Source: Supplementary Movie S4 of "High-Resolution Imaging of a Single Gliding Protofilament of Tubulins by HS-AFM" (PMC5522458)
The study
The authors use high-speed AFM, which resolves finer detail than light microscopy, to watch taxol-stabilised microtubules (porcine brain tubulin) in a cell-free gliding assay. Kinesin motors (human kinesin fragment, biotinylated) are fixed to a surface and can propel filaments when ATP is present.

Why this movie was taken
To follow microtubules closely on one of the surfaces used, a mica-supported DPPC/DPTAP/biotin-cap DPPE lipid bilayer carrying streptavidin and then kinesin, in buffer with 2 mM ATP. On this bilayer the streptavidin forms separate small islands, so the surface is uneven. Single panel, no fluorescent marker: colour shows surface height, normally brighter for higher. Scan area 1500 × 2000 nm, observation period 80 s. The white scale bar has no printed value; it is probably 500 nm, as in the matching figure. No clock is printed. The interval between images is unsure: the figure legend says 0.2 s/frame, which does not fit about 36 distinct images over 80 s.

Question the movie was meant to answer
Do the path and the structure of microtubules change or stay the same over time on the kinesin-coated surface?

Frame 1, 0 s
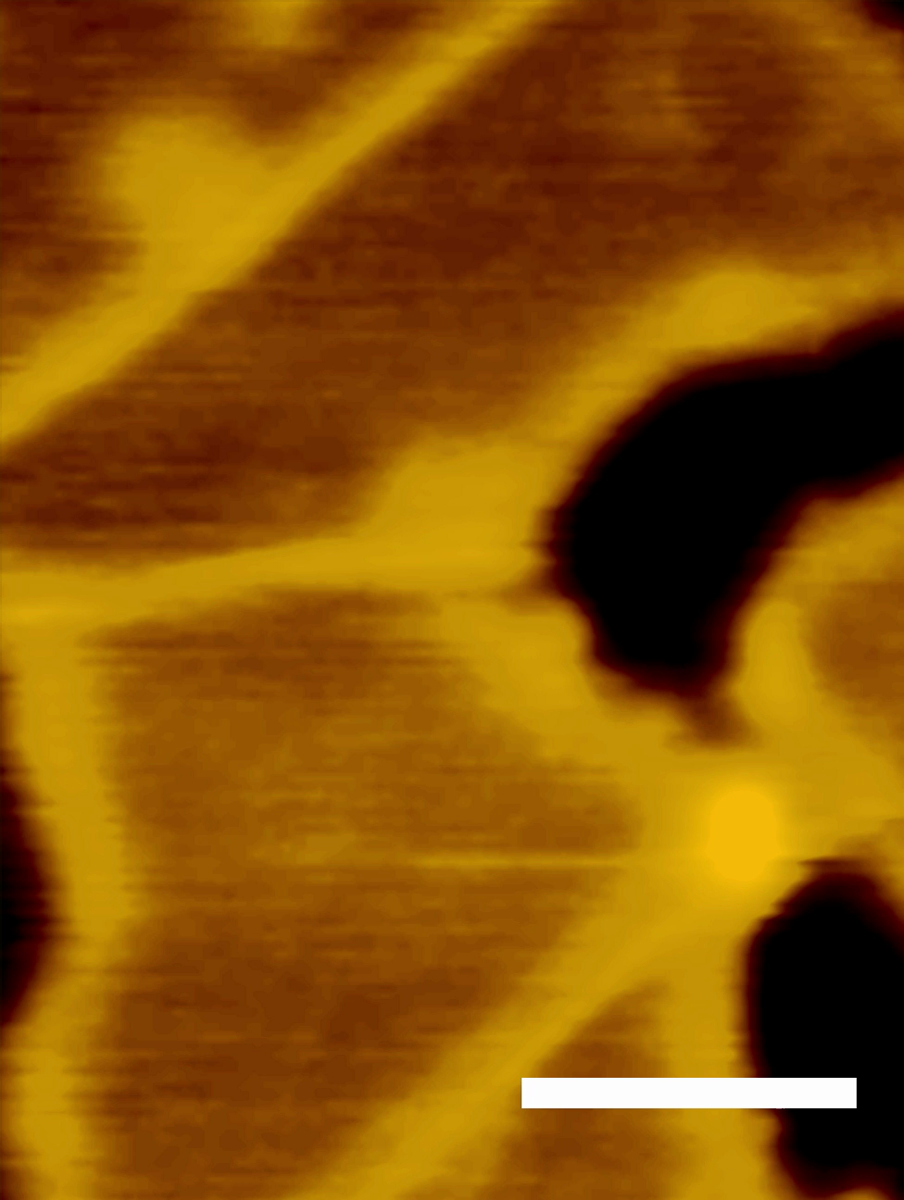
Taxol-stabilised microtubules lie on a carpet of immobilised kinesin in a cell-free system reduced to track, motor and fuel. Each microtubule is a stiff tube of tubulin protofilaments, about 25 nm wide. Kinesin hydrolyses ATP to step toward the plus end, so motors tethered through biotin and streptavidin to the bilayer should push a filament along with its minus end leading. Taxol suppresses disassembly, so any shortening or splitting would point to mechanical damage or loss of tubulin rather than ordinary dynamic instability. The experiment asks whether filaments keep their path and structure on this patchy surface.

At the start, at least one microtubule is clearly bound and apparently intact: it runs as a nearly straight, continuous ridge across the upper left, as its rigidity predicts. Ridges across the middle and toward the lower edge are probably microtubules too, broadened by the AFM tip. The wider, curved bands bend too sharply for relaxed microtubules and are more likely protein-rich island margins, bordering deep gaps that may offer few motors. The tall knob where several bands meet could be stacked filaments or aggregated protein. One frame cannot show gliding, and a long filament sliding along its own axis could look stationary without a visible end.

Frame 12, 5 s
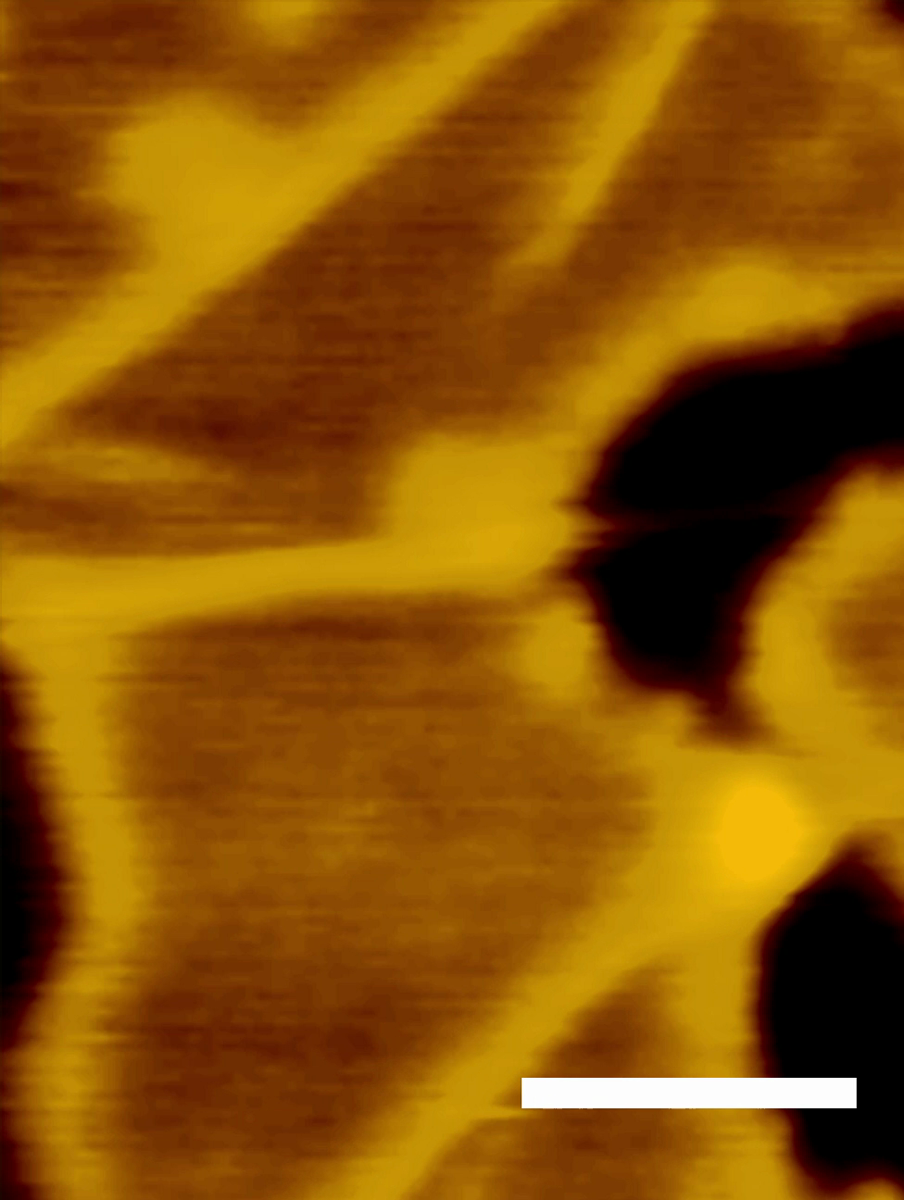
Kinesin is now visibly transporting a microtubule. A filament absent at the start enters past the upper edge, and its leading end advances along a nearly straight path beside the first microtubule, covering about 500 nm within view in two scans. The study's wider movie contains these same scans with a printed clock of 5 s each, so the tip moves at roughly 45–55 nm/s, far below the 950 nm/s or so that kinesin reaches in ordinary gliding assays (PMC3108588). The movie times used here run faster than that clock. Growth could not plausibly extend a tip this fast, so motors must be pushing it, presumably minus end first. Its front looks thinner than the shaft behind, perhaps because the end is loosely held or has lost protofilaments.

The first microtubule keeps its path and shows no break. A faint ridge now crosses the deep gap in line with the middle filament, probably that filament's end reaching over unsupported space. Part of the band bordering the gap has disappeared, so that stretch was not a fixed island margin; it was probably a loosely held filament or protein.

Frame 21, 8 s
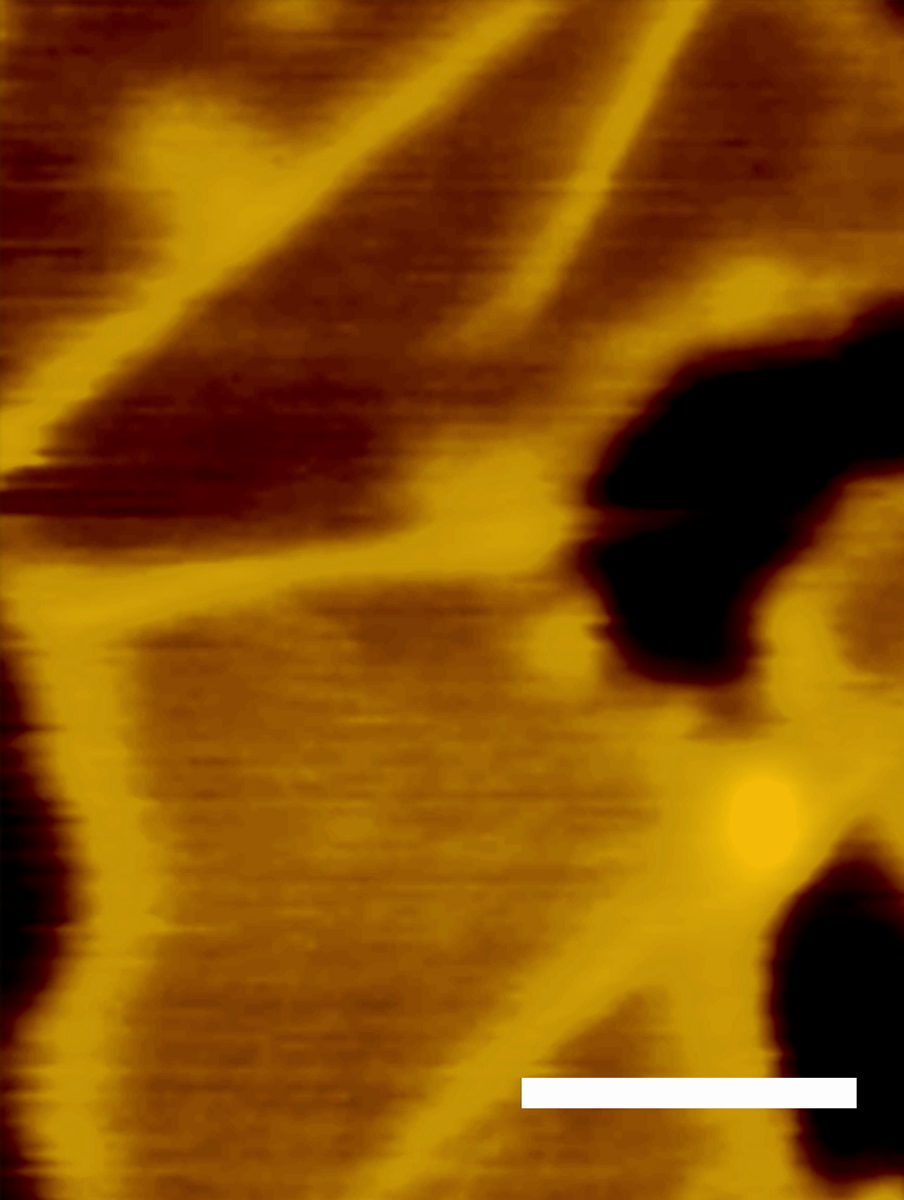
Kinesin keeps pushing the newly arrived microtubule forward along its own axis, but much more slowly. Its leading end advances only about 130 nm in two similar steps, while its shaft extends back past the upper edge along the same straight line. At 5 s per scan that is about 13 nm/s, compared with 45–55 nm/s as it entered. Motors on this patchy bilayer may be sparse or partly inactive, so attached but idle kinesins could act as a brake, and scanning-tip contact could add drag.

The front still tapers into a faint extension, so its thin appearance was not a single-frame effect. A loosely held end or missing protofilaments both remain possible. The first and middle filaments keep their paths without visible breaks.

The ground between those two filaments reads lower, but the low block is cut off along the scan lines, so it is probably image levelling rather than loss of bound protein. The faint ridge still reaches over the gap in line with the middle filament, although it is thinner at its far end, as a loosely held filament end would be.

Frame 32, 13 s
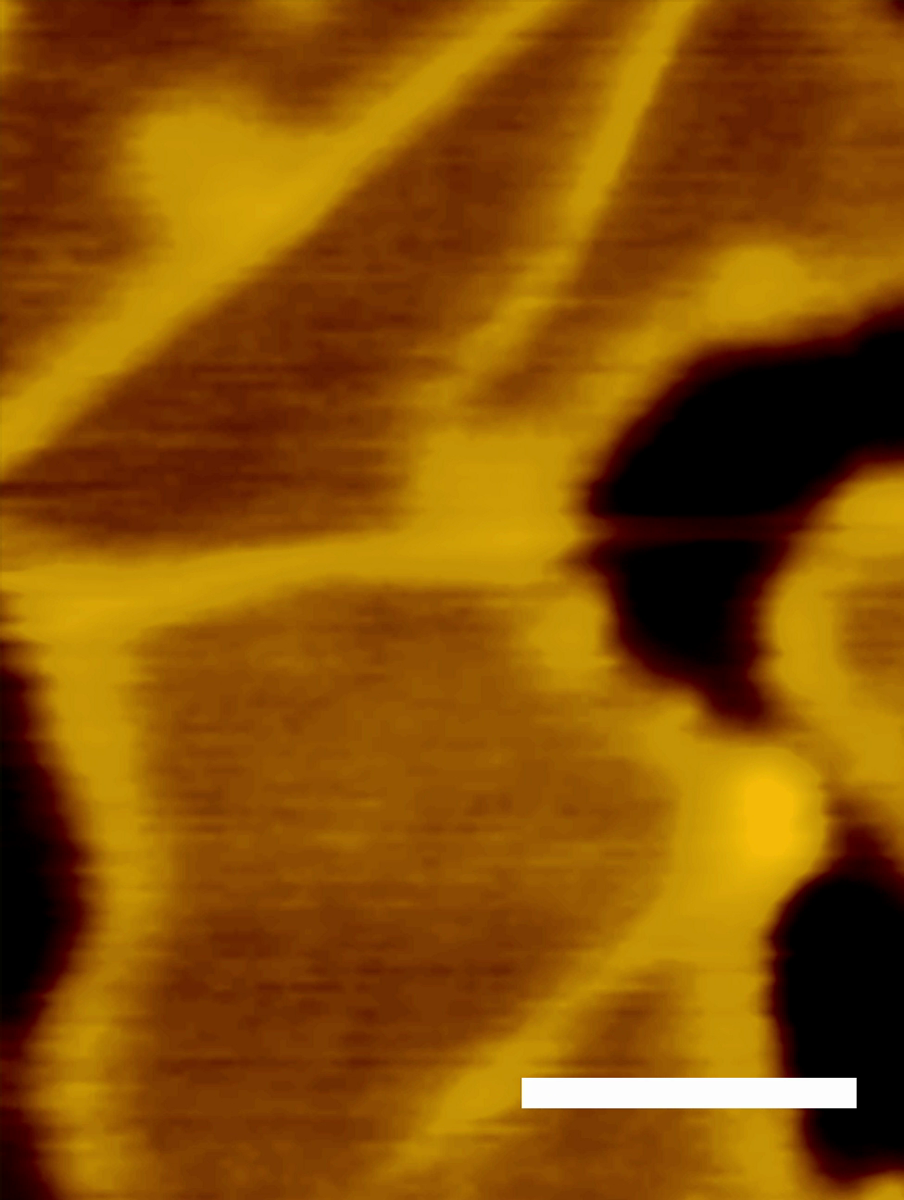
The incoming microtubule has nearly stopped: its tip moves only about another 50 nm in two scans, roughly 5 nm/s, as it nears the raised patch beside the middle filament. Its front veers slightly from the shaft's line, as a short free end might while seeking its next motors, so its path is not perfectly straight.

The middle microtubule, by contrast, is gliding across the deep gap. The ridge in line with it spans the gap, and in the study's wider movie of these same scans a full-thickness shaft has now emerged on the far side. A filament is stiff enough to cross a few hundred nanometres without motors beneath it, so kinesins on the near island can push its front over until those on the next one take hold. Unequal transport of two neighbours suggests that motor supply or obstacles differ locally.

Near the knob, the band beyond it has disappeared and the diagonal ridge on its other side has narrowed. Perhaps one of two bundled filaments slid away, but detachment or loss of protofilaments would look similar.

The first filament remains unbroken.

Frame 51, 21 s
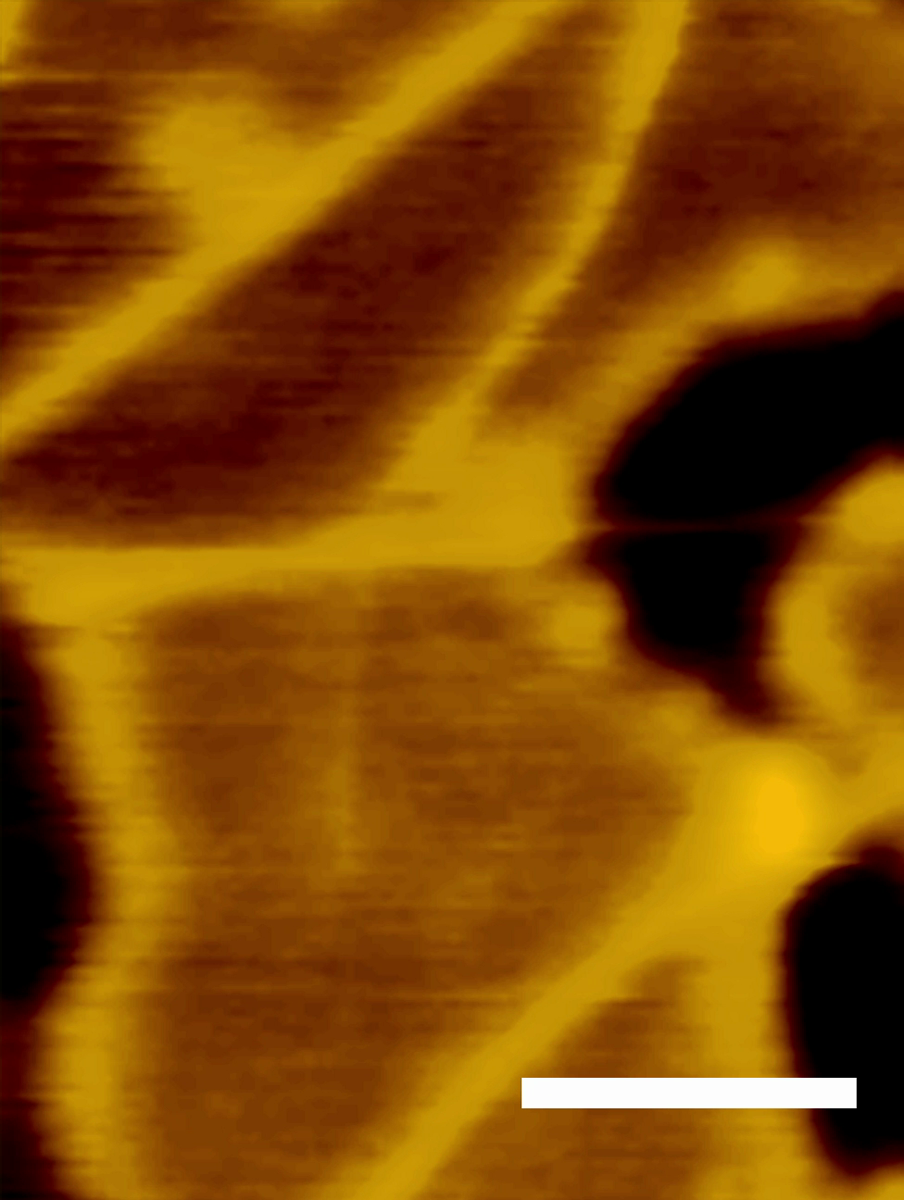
Kinesin appears to be driving a second filament over a path already used. The diagonal ridge below the knob, reduced to a thread soon after the last note, thickens again from the lower edge toward the knob, and a band then reappears beyond it; the wider movie of these scans shows a tapered front emerging there. That order suggests one microtubule's tapered end left and another glided in along the same line, perhaps guided by residual protofilaments or a row of motors. A reversal is possible but unlikely for a plus-end-directed motor.

The first incoming microtubule creeps on until its full-thickness shaft reaches the raised patch, where it meets the middle filament. Its shaft now curves smoothly: motors may be steering the front, or pushing from behind while the front is held. Neither it nor the two older filaments visibly breaks.

A faint low ridge now lengthens below the middle filament, much lower than a microtubule, possibly a stray protofilament. The middle filament stays continuous up to the gap and its ridge still spans it, while in the wider movie its front continues well beyond, so a steady appearance here hides lengthwise gliding.

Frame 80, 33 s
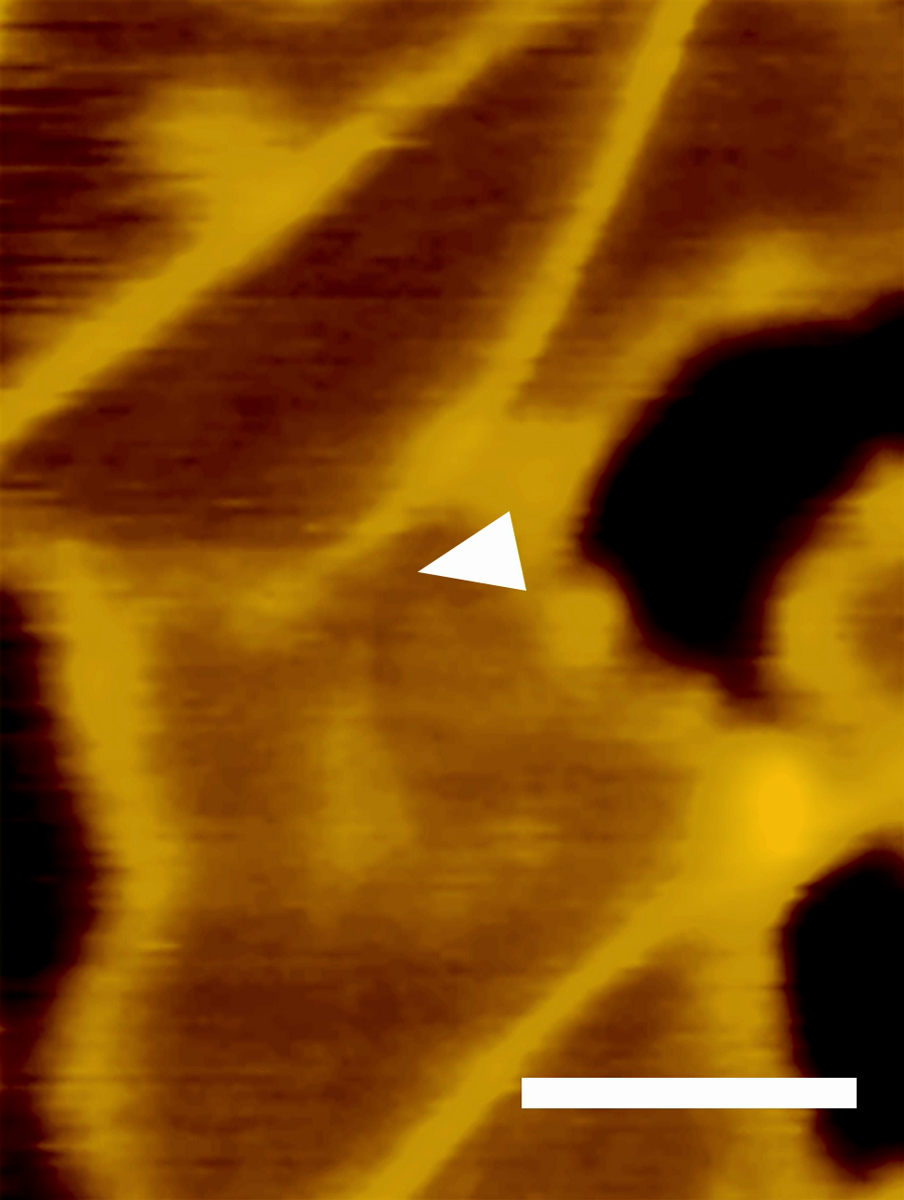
Kinesin has carried the middle microtubule out across the gap, and the incoming one now crosses the line it occupied. The shaft on the near side goes first, leaving only streaks, while the ridge over the gap remains; that ridge then vanishes too, and in the wider movie the far-side shaft is still there. A filament leaving rear end last explains this order better than being knocked off its motors. At 5 s per scan its rear covered about 600 nm at 120 nm/s or more.

The incoming shaft's bow shrinks in the same scan that its neighbour leaves, so the middle filament may have been an obstacle against which kinesins bent it. Its front, marked by the authors' arrowhead, now extends about 300 nm beyond the raised patch, turns aside and thins into a low strand that was absent one scan earlier. Protofilaments fraying from the leading end are a good candidate. In another gliding assay, such a bundle at the tip led the microtubule round a curve (PMC5175155), so steering by the strand could also have contributed to the bend.

The low ridge below has broadened into a patch, more like loose protein than a protofilament. The picture is identical from 26 to 33 s, a held image, so it cannot show that gliding stopped.

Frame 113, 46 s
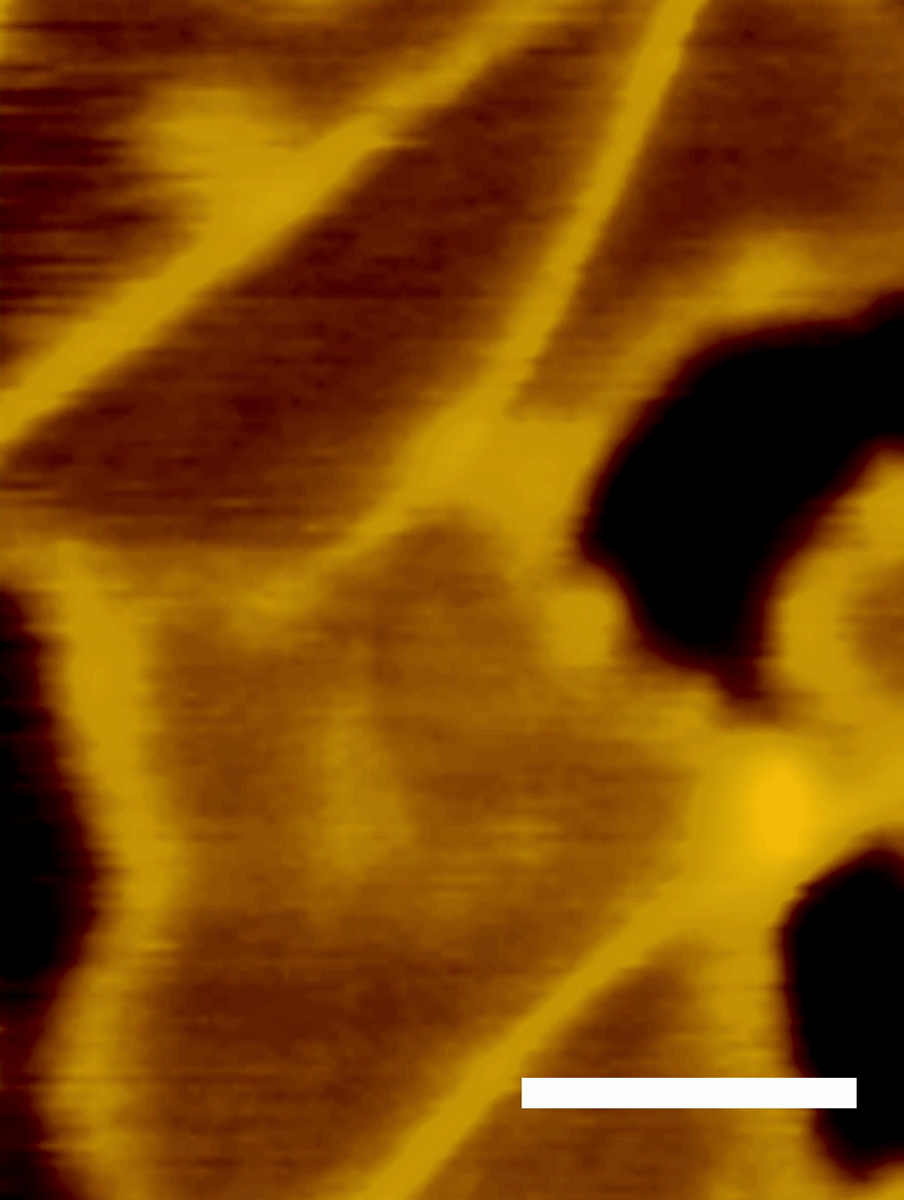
Nothing can be said about kinesin's activity over this interval, because the same scan is still being held and only the authors' arrowhead has gone. The incoming microtubule's unchanged tip is therefore not evidence of a stall, and the intact first filament and diagonal filament are not new evidence of stability.

The authors paused here to mark the thin front, where the shaft narrows into a low strand turned toward the left-hand band. With the arrowhead removed, the surface it covered shows only low background and the edge of the raised patch. No second filament was hidden beside the front, so the strand probably continues from this single microtubule, either as a bundle of protofilaments fraying from its leading end or as a loosely attached tip.

The hold, from 26 s, stands for one 5 s scan rather than 20 s of experiment, so rates must be counted per scan and not from the movie time.

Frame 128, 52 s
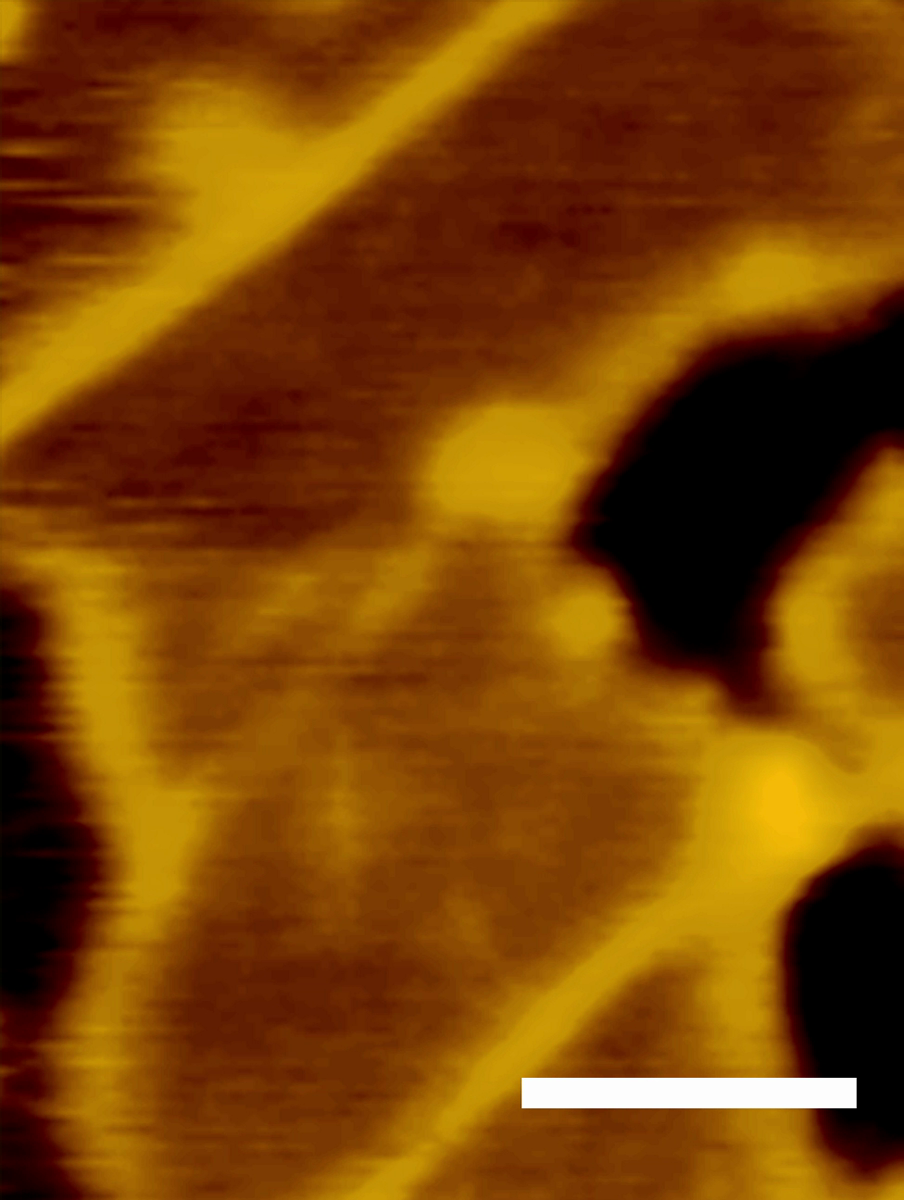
The incoming microtubule appears to split at its front: the shaft takes a new, steeper heading while the thin strand that had led it stays behind on the old line. In the first new scan the two form a fork, with the full-height shaft end emerging below the raised patch and the low strand still lying to its left. The likeliest reading is that protofilaments at the leading end stayed bound to their own motors and the rest of the tube was pushed past them. In another gliding assay, kinesins unzipped frayed leading ends in this way, and a filament led round a curve by such a bundle straightened once the bundle broke off (PMC5175155). Here, too, the shaft is now straight.

Kinesin carries the rest through: the rear end, presumably the plus end, follows the shaft's path into view from the upper edge and advances about 320 nm in one scan, about 65 nm/s, while the front runs on to the left-hand band. Its length stays near 1 µm, so this is transport rather than depolymerisation from the rear.

The shaft then vanishes within one scan, leaving two faint traces below the raised patch and a new bulge where its front met the band. It may have slid on along that margin, but sudden detachment is equally possible. The first and diagonal filaments keep their lines.

